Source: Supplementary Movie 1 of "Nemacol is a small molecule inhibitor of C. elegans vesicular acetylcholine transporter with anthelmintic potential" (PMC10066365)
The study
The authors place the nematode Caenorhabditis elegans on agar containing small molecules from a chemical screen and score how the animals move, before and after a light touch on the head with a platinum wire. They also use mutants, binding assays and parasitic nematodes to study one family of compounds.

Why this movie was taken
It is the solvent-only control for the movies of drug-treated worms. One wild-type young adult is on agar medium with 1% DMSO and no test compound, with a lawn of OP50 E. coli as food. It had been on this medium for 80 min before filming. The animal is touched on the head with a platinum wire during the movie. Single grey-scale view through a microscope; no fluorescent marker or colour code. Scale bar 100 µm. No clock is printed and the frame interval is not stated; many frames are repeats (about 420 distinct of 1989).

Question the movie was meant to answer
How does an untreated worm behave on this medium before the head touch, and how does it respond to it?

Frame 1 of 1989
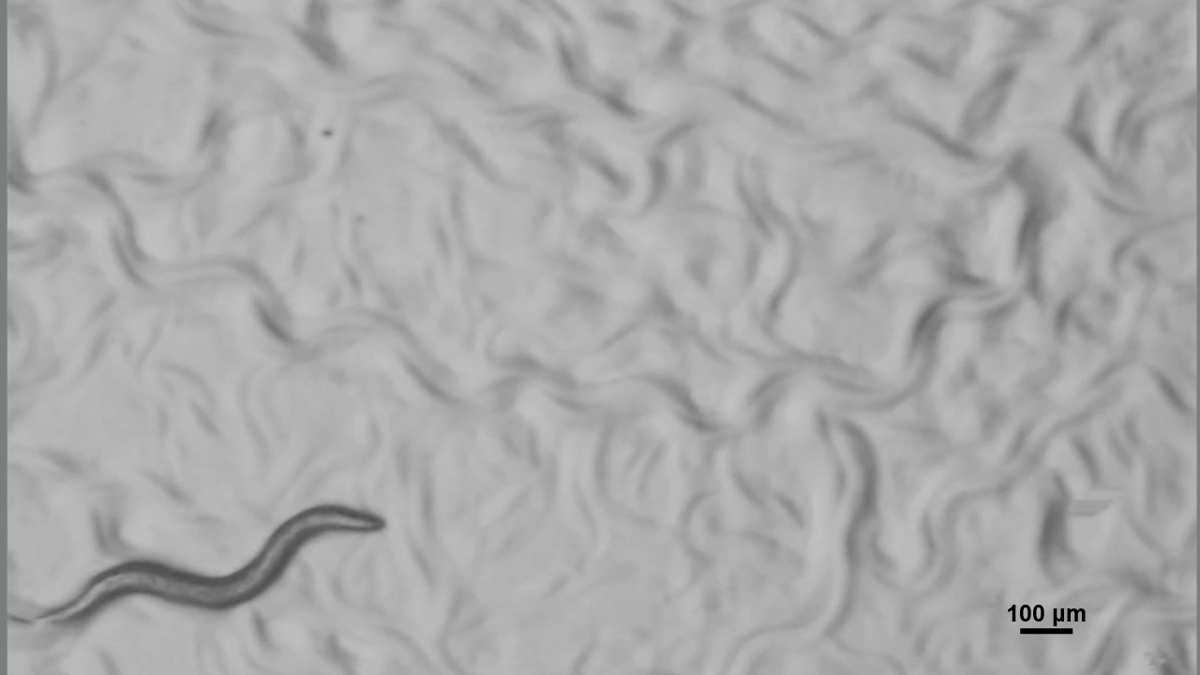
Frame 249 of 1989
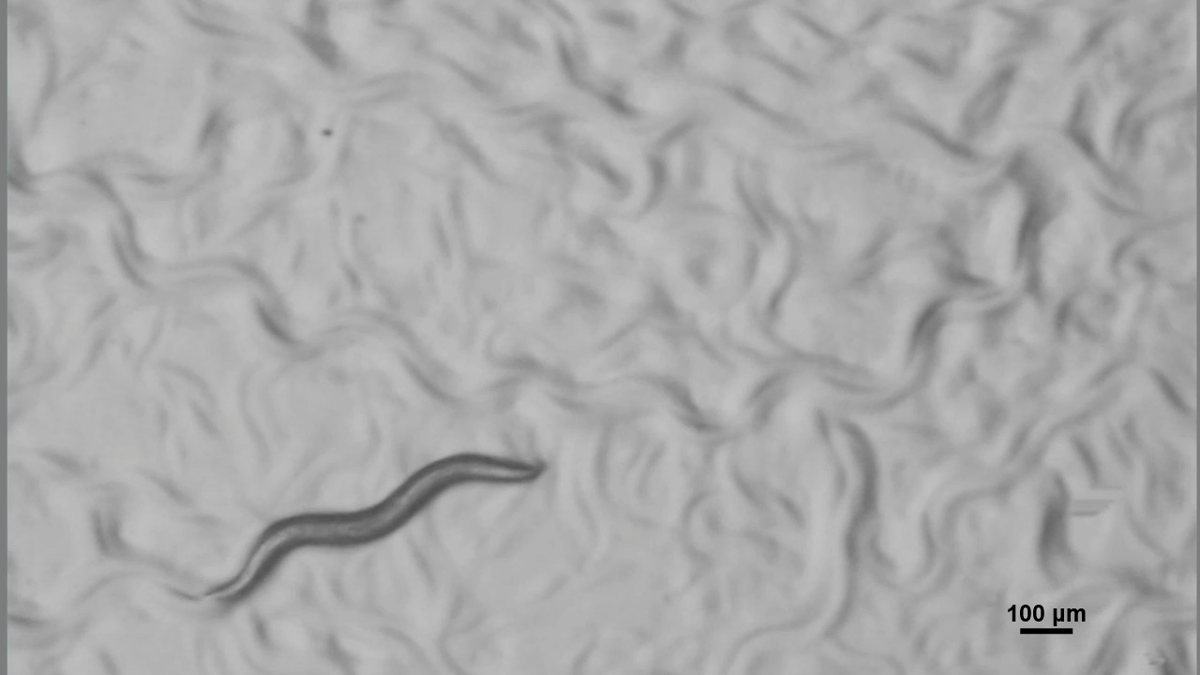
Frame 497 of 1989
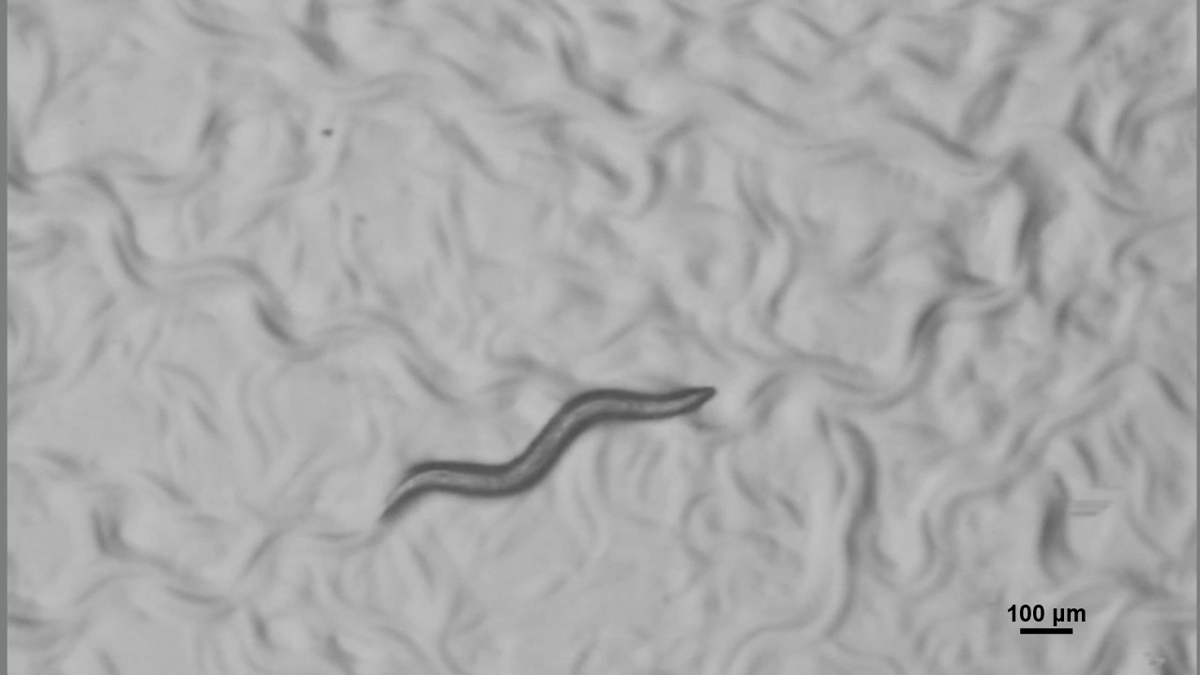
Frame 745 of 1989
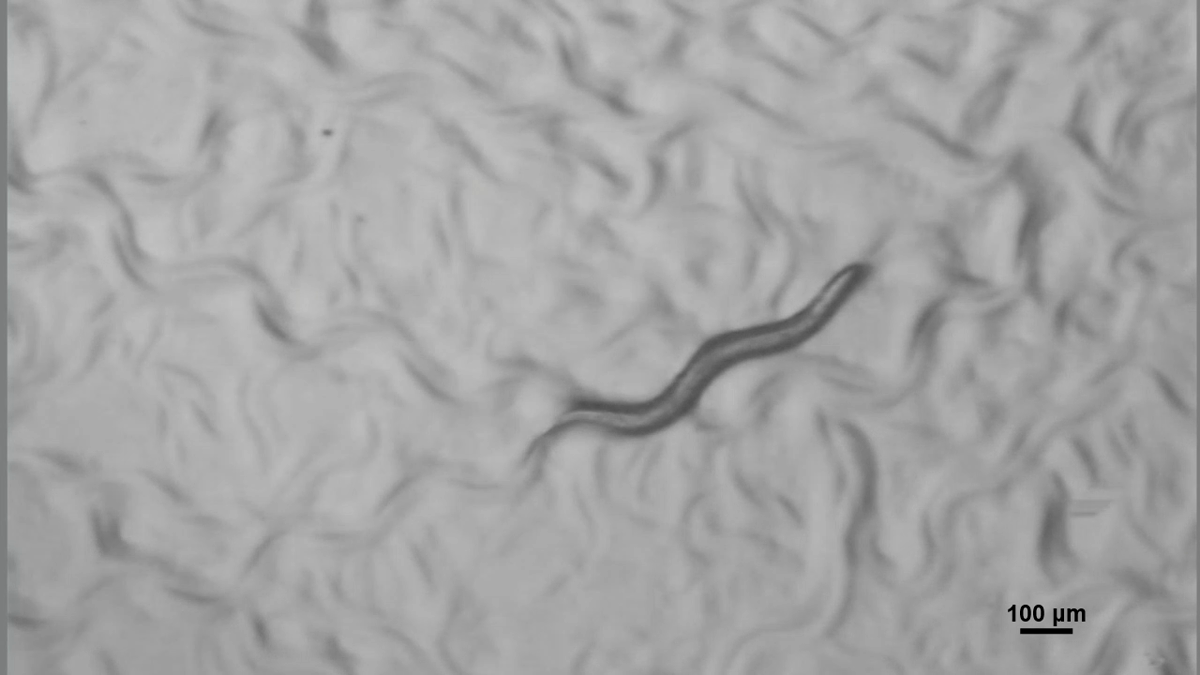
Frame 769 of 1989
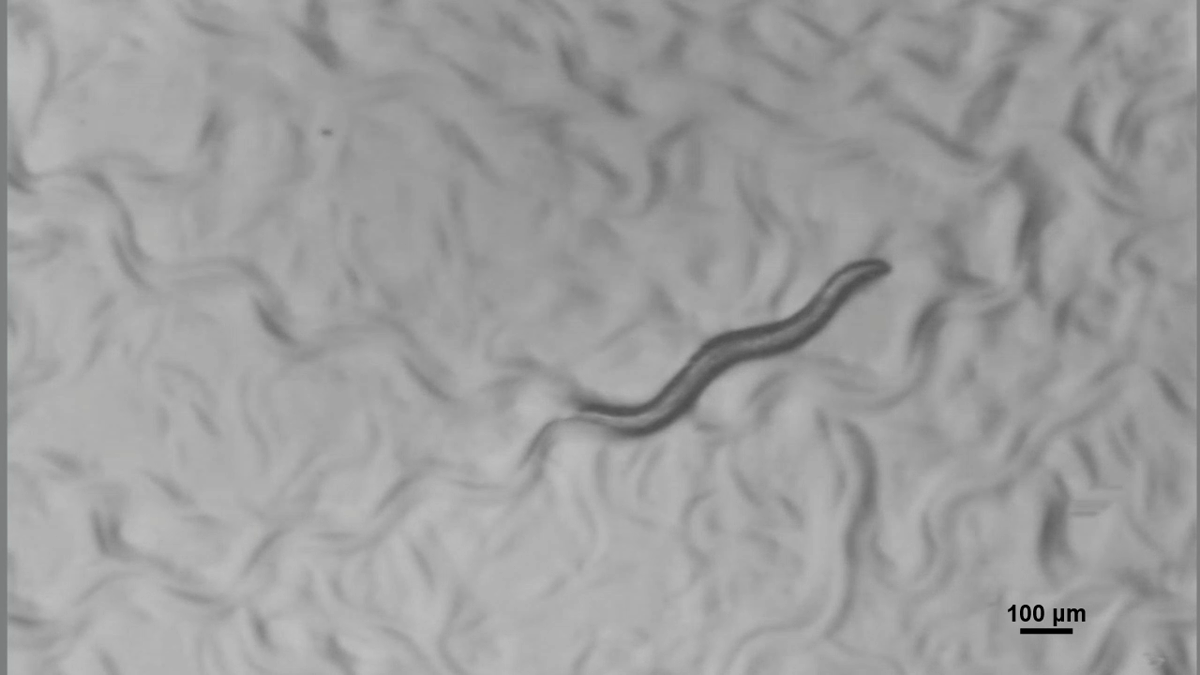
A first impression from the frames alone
The worm may speed up in two different ways: longer, deeper waves in reversal, faster rhythm in the later forward run. Seen: baseline forward crawling takes about 230 frames per head cycle at about 1.6 µm per frame. Backing runs at about twice that pace, yet the leading tail needs nearly 200 frames per swing cycle (late reversal) and founds visibly deeper, longer bends (1248, 1304, 1474). After the turn the head cycles in about 125 frames at roughly 1.5-1.7 times baseline pace. Inference: reversal gains speed mainly from path length per cycle, while the escape run gains it mainly from frequency. Established: forward and backward crawling use different motor neuron classes (B and A), and A-type neurons are thought to contribute to generating the backward rhythm, so separate control of wavelength and frequency is plausible. The head's 100-frame cycle in early reversal only reads out old, short forward bends leaving the body, so it is not the reversal rhythm. Each phase offers only one or two cycles.

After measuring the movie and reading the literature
Backing worm lengthens its waves as rhythm slows
In one reversal by one worm after a head touch, backing began at about twice the earlier crawling speed, then slowed in rhythm while its waves grew longer and deeper; the forward run after the turn seemed to gain speed mainly from a quicker rhythm.

The count comes first: one worm, one reversal, two tail-born cycles. The needed test, other solvent-treated worms, cannot be run, because the companion movies show drugged animals.

A worm crawling without much slip moves at wavelength times frequency, so it can speed up by beating faster or by making longer waves. The first reader proposed longer waves in backing and a faster rhythm in the later forward run. I traced midlines outside the contact and closed-coil frames, corrected the stage jump, and built curvature maps.

Before the touch the worm crawls at 1.49 µm per frame, with a 209-frame cycle and a wave 0.53 body lengths long. Backing is not one state. It starts near 3 µm per frame, with waves of the old length passing in about 108 frames; these are probably forward bends run out in reverse (inference). The first tail-born cycle takes 138-149 frames and carries the worm 403-419 µm, so rhythm and path contribute about equally. The second takes 184-194 frames and carries it 466-483 µm, so rhythm is nearly back to baseline and the gain rests on longer, deeper waves. Fitted wavelength goes 0.55, 0.69, 0.73, 0.77 and bending nearly doubles. 'Mainly path length' is thus true only late.

After the turn, speed is 1.46 times baseline and half-cycles shorten from 108 to 81 frames, giving a full cycle of about 150-165 frames, not 125. Its wavelength, about 0.55, is weakly determined.

Several measurements count against this reading. Zero-crossing spacing gives only 0.58-0.64 late in reversal and 0.39 after the turn, the first biased short by few crossings. The post-turn fit is poor (R2 0.58). Repeated frames are uneven and could raise late frequency to 1.25 times baseline, though image change and speed favour file time. Late slip is slightly greater.

The likeliest reading is the ordinary escape sequence: retrace, deeper wave, omega turn, aroused run. Fast evoked reversals and forward runs are published, as is backing that retraces and then veers with a changed wave. The nearest study found frequency and amplitude up after touch but wavelength unchanged, which speaks against generality. The source paper scores backing only by eye in the passages, two figures and supplements examined; Figs 3-5 were judged from captions. Motor-neuron causes are untested. What remains new is a cycle-by-cycle split in one reversal.

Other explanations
(1) A direction-specific gait, with A-motor-neuron backing setting a longer wave (about 12%). For: path per cycle is longer from the first tail-born cycle. Against: only two tail cycles; PMC7986531 found wavelength unchanged after head or tail touch while frequency and amplitude rose (n=9). Cause untested: no neurons seen.
(2) Relaxation or fatigue within the reversal, rhythm slowing as the wave lengthens (about 10%). For: monotonic trend over four overlapping windows. Against: confounded with turn onset; untested.
(3) Time-base or segmentation artefact for the whole pattern (about 8%). For: uneven repeats, tail ends joining furrows, 13 px jump, disagreement between wavelength estimators. Against: curvature and wavelength do not use the clock, and bands are visible in the unsmoothed kymograph.
(4) Slip: crawl/wave speed ratio 0.92 baseline, 0.92 early, 0.84 late reversal, 0.91 post-turn; it lowers late speed a little and cannot create the longer wave.

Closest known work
Nearest: PMC7986531 (opened, passages read). Before/after harsh touch, wild type gains speed, frequency and amplitude while wavelength did not change; speed correlates with frequency in both directions; amplitude and wavelength 'may contribute to fast locomotion'. Same: frequency and amplitude gain. Differs: longer waves late in our single reversal. What is left as new is only the cycle-by-cycle split within one reversal.
PMC3391229 (opened, passages read): crawling changes abruptly in amplitude, wavevector and phase, also in backing, where worms often retrace their track and then veer off. Same kind of change; no speed decomposition in the passages read.
PMC8932558 (opened, passages read): tap reversals at double the speed of spontaneous ones, then a faster forward run for about 3 min. Same sequence; no frequency/wavelength split in the passages read.
PMC5780044 (opened, passages read): A motor neurons as backward oscillators; wave speed after ablation.
PMC7100941 (opened, passages read): heat escape; no wavelength passage found.

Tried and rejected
Zero-crossing wavelength late in reversal (0.58-0.64 L): too few crossings, biased short, kept as evidence against. Midbody post-turn cycles of about 100 frames: set aside because they include a 17-frame weak sign change from the uncoiling body; they would support a faster rhythm than I report. Contact frames about 721-1193 and closed-coil frames about 1620-1705: not measured. Movie 3 as comparator: unusable. Distinct frames as clock: less well supported.

